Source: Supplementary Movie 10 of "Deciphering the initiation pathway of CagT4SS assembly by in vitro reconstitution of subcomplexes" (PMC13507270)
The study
The authors purify recombinant Helicobacter pylori Cag proteins (CagX, CagY, CagM; made in E. coli), parts of a type IV secretion system, and study how they assemble in vitro. No cells are filmed.

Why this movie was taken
To compare pre-formed rings made of CagX alone (panel labelled CagX, top) with rings of CagX plus a CagY fragment, CagY PRC-OMCC (panel labelled CagXY, bottom). High-speed atomic force microscopy in liquid, tapping mode, continuous scanning at 0.15 s/frame. There are no fluorescent markers: in the orange colour scale, brighter should mean taller. The rings lie on a mica surface; the exact surface for each panel is not stated for this movie. Scale bars 15 nm. Each panel carries a clock, from 0.00 s; the last usable frame reads 18.8 s and shows one unlabelled panel in the lower position. It is unsure whether the file joins several clips, so the clock may restart.

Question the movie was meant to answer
How do the shape and structure of each kind of ring behave over time during imaging, and do the two kinds differ?

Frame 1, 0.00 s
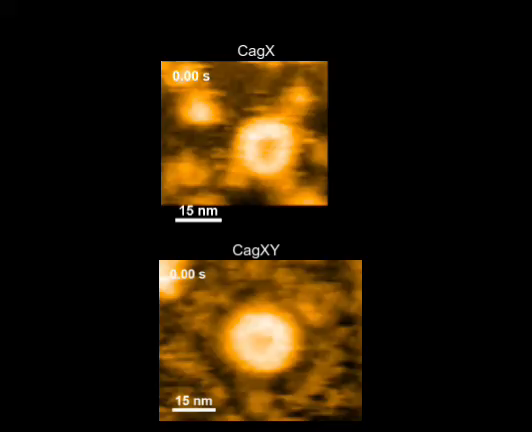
The Cag type IV secretion system is the machine *H. pylori* uses to deliver the oncoprotein CagA into gastric epithelial cells. In the intact bacterium, CagX and CagY, relatives of VirB9 and VirB10, help build two stacked rings, the outer membrane core complex (OMCC) and the periplasmic ring complex (PRC) beneath it. Here there is no membrane, no substrate and no energy source. Purified proteins have already formed rings, and the AFM tip taps across them every 0.15 s, so the experiment asks how well subunit contacts alone hold each ring's shape, and whether the CagY fragment changes that.

Both assemblies start as closed rings. CagX alone forms a ring roughly 17 nm across, with a distinct central depression and a rim of uneven height, which could reflect flexible subunits, a tilted ring or uneven tip contact. Smaller particles lie around it, possibly unassembled CagX. The CagXY ring is broader, roughly 22–26 nm, with a thicker, more even wall and a shallower centre, as expected if CagY adds mass to a CagX scaffold. Tip broadening inflates these widths and can partly fill the pore, and height scales may differ between panels. Individual subunits are not resolved, and one frame cannot show which ring is more stable.

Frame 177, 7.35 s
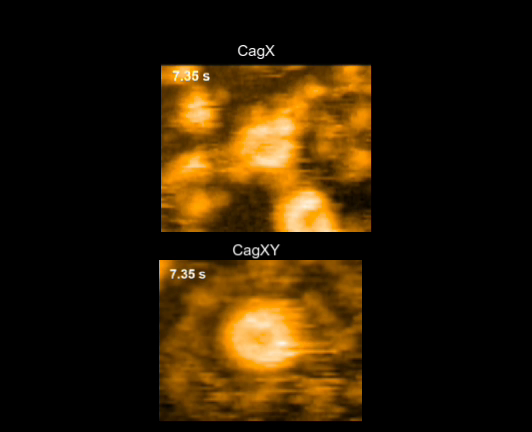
The CagX ring loses its closed shape under repeated tapping, while the CagXY ring holds together. CagX stays closed through 3.00 s; at 3.15 s its wall opens on one side, leaving a horseshoe. The opening narrows at 3.45 s but does not heal, and by 4.80–6.15 s a tall crescent remains opposite a lower, fragmented wall. By 7.35 s the pore is barely traceable within an irregular patch. Because one arc outlasts the rest, probably a few lateral CagX–CagX contacts gave way first and the freed ends then shifted. Tip force may drive this, so it shows mechanical weakness rather than spontaneous disassembly. A neighbouring ring, now coming into view, also has an uneven rim.

CagXY keeps its outline, width and shallow centre; its dimming at 4.80 s is height rescaling around a spike. Streaks along one flank from 6.15 s could be mobile protein or poor tip tracking. In the native periplasmic ring, part of CagY wraps around CagX (PMC7511236), so the CagY fragment probably braces the CagX scaffold in a similar way, though this compares single rings, possibly on different surfaces.

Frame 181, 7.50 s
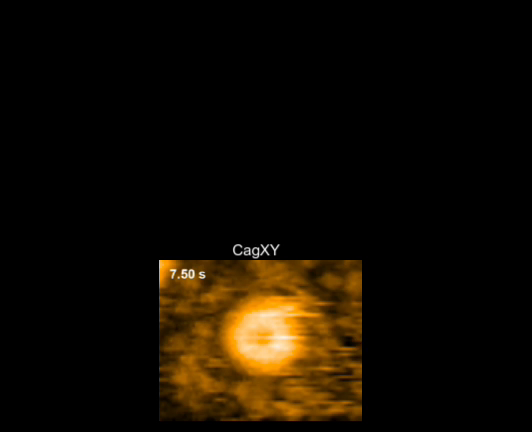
The CagXY ring stays closed across this single 0.15 s scan, with the same outline, a continuous wall and a central depression. The depression looks slightly crisper than at 7.35 s, but one scan is too little to call that a pore opening; a small change in tip contact would do the same.

The streaks remain on the same flank but fall on different scan lines. A subunit fixed in the wall should reappear in the same place, so they more likely come from the tip losing contact as it descends the ring's steep side, or from a loosely held protein segment flicking under it. Either way, the wall beneath is not breached.

The CagX recording ends here, so its blank panel does not mean the ring dissolved. Whether the damaged CagX ring would have re-closed or fallen apart is unknown, and from now on CagXY's persistence has no simultaneous CagX comparison.

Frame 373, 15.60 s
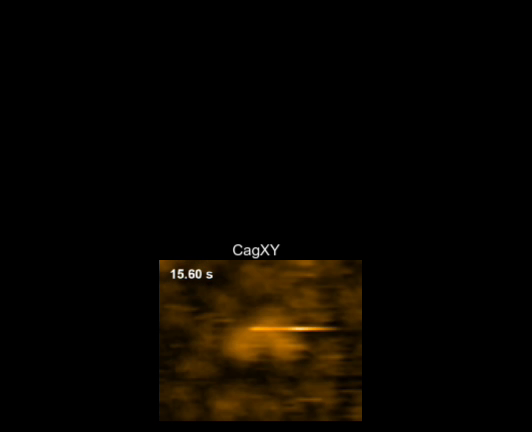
The CagXY ring opens on its streaked flank and then splits into arcs instead of crumbling. From 7.65 s the wall there drops to roughly 55–70% of the height of the rest, and in the scans that follow, up to 9.75 s, the ring stays an open C. A gap that persists in one place fits failed subunit contacts better than poor tip tracking alone. By 10.05 s contacts have also failed on the opposite side: the ring has parted into a large arc and one about half its area. A spike crosses the ring in the scan just before, so the tip probably helped, or caught the pieces as they moved.

The arc centres are 17 nm apart at 10.05 s and 22 nm by 12.45 s. The smaller arc then shrinks to a remnant at 12.90 s and is no longer distinct at 13.05 s, probably broken up or swept away. The larger keeps its area and curvature, so its subunits still hold one another; its dimness at 15.60 s is rescaling around another spike.

CagY may therefore delay failure but does not prevent it. CagX opened at 3.15 s and CagXY at 7.65 s, but these are single rings under possibly unequal force.

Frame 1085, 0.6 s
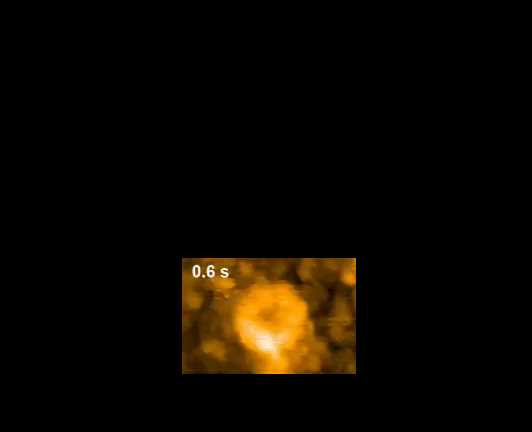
The last CagXY arc breaks in two before its recording ends. At 15.75 s, one scan after the spike, it has become a larger and a smaller piece about 16 nm apart. Together they cover nearly the area the arc had, so it split at an inner contact instead of losing subunits. The pieces then move apart, mostly along the tip's scan direction, to 35 nm at 18.45 s, so they are only loosely held on the surface and probably pushed.

The ring now shown at 0.6 s is a different assembly in a new recording with its own clock. The same recording appears in the paper's Supplementary Movie 15, labelled CagM-CagX only, so this ring contains CagM and no CagY, and the panel is probably left over from editing. Using that movie's scale bar, it is about 38–39 nm wide, twice the CagX ring, as expected if CagM adds an outer ring around CagX.

The subunits form a complete circle around a small central depression. One arc stands clearly taller and meets a mass of protein just outside; extra protein may sit there, or the ring may be tilted over material beneath it. Smaller particles nearby are probably unassembled protein or fragments.

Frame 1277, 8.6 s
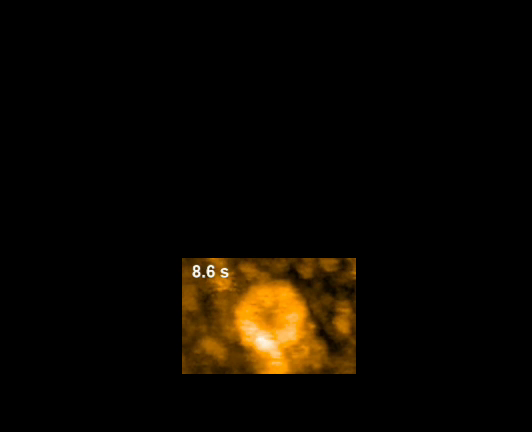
The CagM–CagX ring holds together through about 8 s of continuous tapping, so its subunit contacts are withstanding the load. The wall stays closed at every point checked, the outline keeps its size, and the shallow central depression neither widens nor fills lastingly. No flank opens into a C, as happened in the CagXY ring.

The tallest arc stays where it began, still joined to the protein mass outside the ring, at about 1.6 times the typical rim height. A loosely resting molecule would probably have shifted or been swept off, so firmly bound extra protein, a fixed tilt or a stable difference in subunit conformation is more likely. The arc beside it stands higher around 3.3–5.0 s, sinks to rim level near 7 s and is raised again by 8.6 s. Flexible domains or varying tip contact could explain these reversals; they are not evidence of added subunits.

This ring has already outlasted the CagX ring, which opened at 3.15 s. CagM, which the authors place over one face of the CagX ring, may steady it, but the two were recorded at different scan speeds, and without CagY this ring says nothing about what CagY does.

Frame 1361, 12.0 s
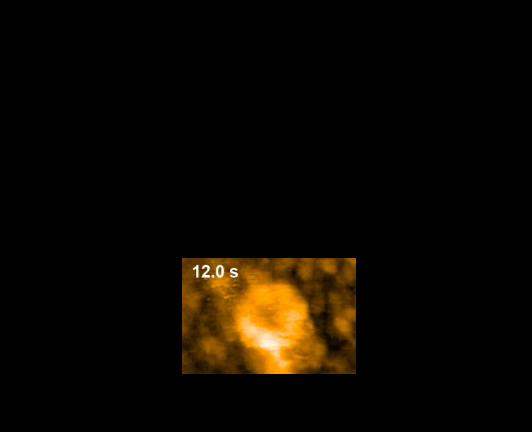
The CagM–CagX ring stays closed to 12.0 s, with its wall and outline persisting around the same shallow depression. By this age the CagXY ring had opened and parted into arcs, so breakage within about 10 s is not an inevitable result of scanning. The difference cannot be put down to composition alone: CagM may add contacts that hold the CagX scaffold, but surface attachment, assembly completeness or gentler tip force could equally explain it.

The arc beside the tallest one keeps changing apparent height: it is low at 9.2 s, streaked at 9.8 s, somewhat taller at 10.4 s and low by 11.6 s. This reversibility fits flexible domains moving under the tip, or uneven tracking, better than subunit loss and replacement. The streaks pass without a breach, so streaking alone does not mean that a wall is loosening.

The tallest arc remains joined to the protein outside, where a small raised knob persists from 9.2 s. That attachment might steady the ring, but nothing here tests it.

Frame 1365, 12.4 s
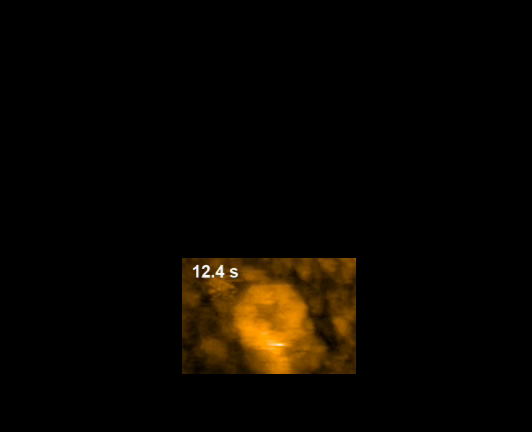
The ring stays closed over this 0.4 s, and the main change is on its tallest arc, where something moves under the tip or the tip briefly loses contact. At 12.4 s a very high signal appears there on only a few scan lines, too narrow for a new subunit added to the wall. A flexible segment or loosely held protein flicking upward could produce it, as could poor tracking. The dimming of the whole ring is mostly height rescaling around this spike, so it does not show that the wall or the attached protein outside was lost. The raised knob is no longer distinct, but the compressed scale could hide it.

The arc next to the tallest one stays low at 12.2 s, while small patches further around the wall and opposite the tallest arc stand out in that scan. Brief changes in several places fit flexible domains or uneven contact all round the ring. The central depression then looks larger at 12.4 s. Local loosening of the inner wall is possible, but in one scan a change in tip contact would look the same, and the outer wall shows no breach.

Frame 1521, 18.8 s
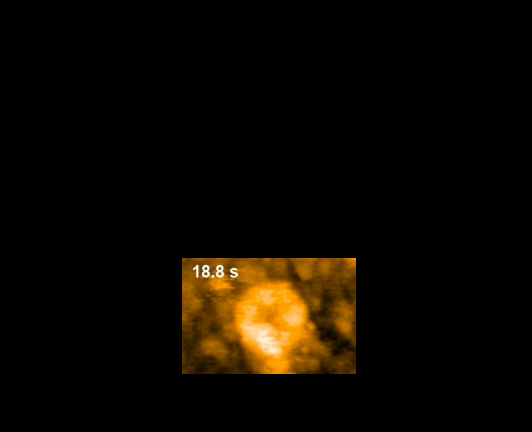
The CagM–CagX ring stays closed to 18.8 s, so its subunit contacts outlast tapping that continues well past the ages at which the CagX and CagXY rings had opened. The tall arc and attached protein are intact at 13.4 s, confirming that the dimming at 12.4 s was rescaling around a brief spike. The central depression is compact again by 14.4 s, so its earlier enlargement was not lasting loosening; it looks wider on a streaky scan at 17.8 s and recovers by 18.8 s.

Height is redistributed around the rim. From about 15.3 s the arc opposite the tallest one stands roughly 10% higher relative to the rim than before, fades near 18 s and is partly raised again by the end. The tallest arc meanwhile becomes less dominant, from about 1.5–1.6 to 1.4 times the typical rim height, and the arc beside it is lower on average. A slight change of tilt could lower one side and raise the other together; flexible domains or changed tip contact could also explain it, and the unchanged outline argues against much added protein.

Without CagY and at another scan speed, this ring cannot show whether CagY strengthens CagX.

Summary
Purified CagX forms closed rings held by contacts between subunits, without membrane, substrate or energy source; CagX with the CagY fragment forms a broader, thicker-walled ring. Repeated AFM tapping tests how well those contacts hold, though it may itself cause the damage.

The CagX ring was closed through 3.00 s, opened on one side at 3.15 s and was an irregular patch by 7.35 s, where its recording ends. The CagXY ring stayed closed through 7.50 s, opened into a C from 7.65 s and parted into two arcs by 10.05 s. The smaller arc was gone by 13.05 s. The larger kept its curvature to 15.60 s, then broke in two at 15.75 s, and its pieces moved from 16 to 35 nm apart by 18.45 s.

After a long blank stretch comes a third, unlabelled ring with its own clock. The same recording appears in Supplementary Movie 15 as CagM-CagX only, so it is not part of this comparison. About 38–39 nm wide, it stayed closed from 0.6 to 18.8 s.

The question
The movie answers this partly. The two labelled rings differ: CagXY is broader (about 22–23 nm against 18 nm at half height) and keeps its closed shape more than twice as long (opening at 7.65 s against 3.15 s). CagXY is not indestructible: it opens, splits into arcs, and its last arc breaks too. Both rings open on one side first, and CagXY leaves curved arcs whose subunits still hold together.

The comparison rests on one ring of each kind, and surface and tip force may differ. Scanning tips can break even streptavidin–biotin bonds (PMC7496922), so these times measure resistance to tapping, not natural lifetime. In the native periplasmic ring, part of CagY wraps around CagX (PMC7511236), which would suit a bracing role. The movie therefore suggests that the CagY fragment strengthens the ring, without establishing how much or by what mechanism.

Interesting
1. CagXY failed in steps (7.65, 10.05 and 15.75 s), and each of the last two breaks appeared one scan after a height spike on the ring or arc. Some interfaces may be weaker, perhaps where CagY is missing, and the tip may strike the final blow. The steps are clear; the cause is a guess, since a spike could also be a piece already moving, and a spike at 4.80 s broke nothing. Test by mapping breakpoints in many rings at several tapping forces and CagX:CagY ratios, with tagged CagY.

2. The CagM–CagX ring, which lacks CagY, survived 18.8 s while CagX alone opened at 3.15 s. CagM may also hold the CagX scaffold together. The survival is clear; the cause is not, because scan speed differs (0.2 s clock steps) and force may too. Test CagX, CagX–CagY and CagM–CagX rings side by side at equal force, with many rings of each.

3. The CagM–CagX ring's tallest arc stayed joined to outside protein, yet became less dominant from about 15 s while the opposite arc rose. The ring may be tilted over that protein and rocking slightly, or flexible domains may be moving. I am moderately sure the height signal changed, but not that protein moved. Test by comparing trace and retrace scans at lower force, and rings with and without attachments.

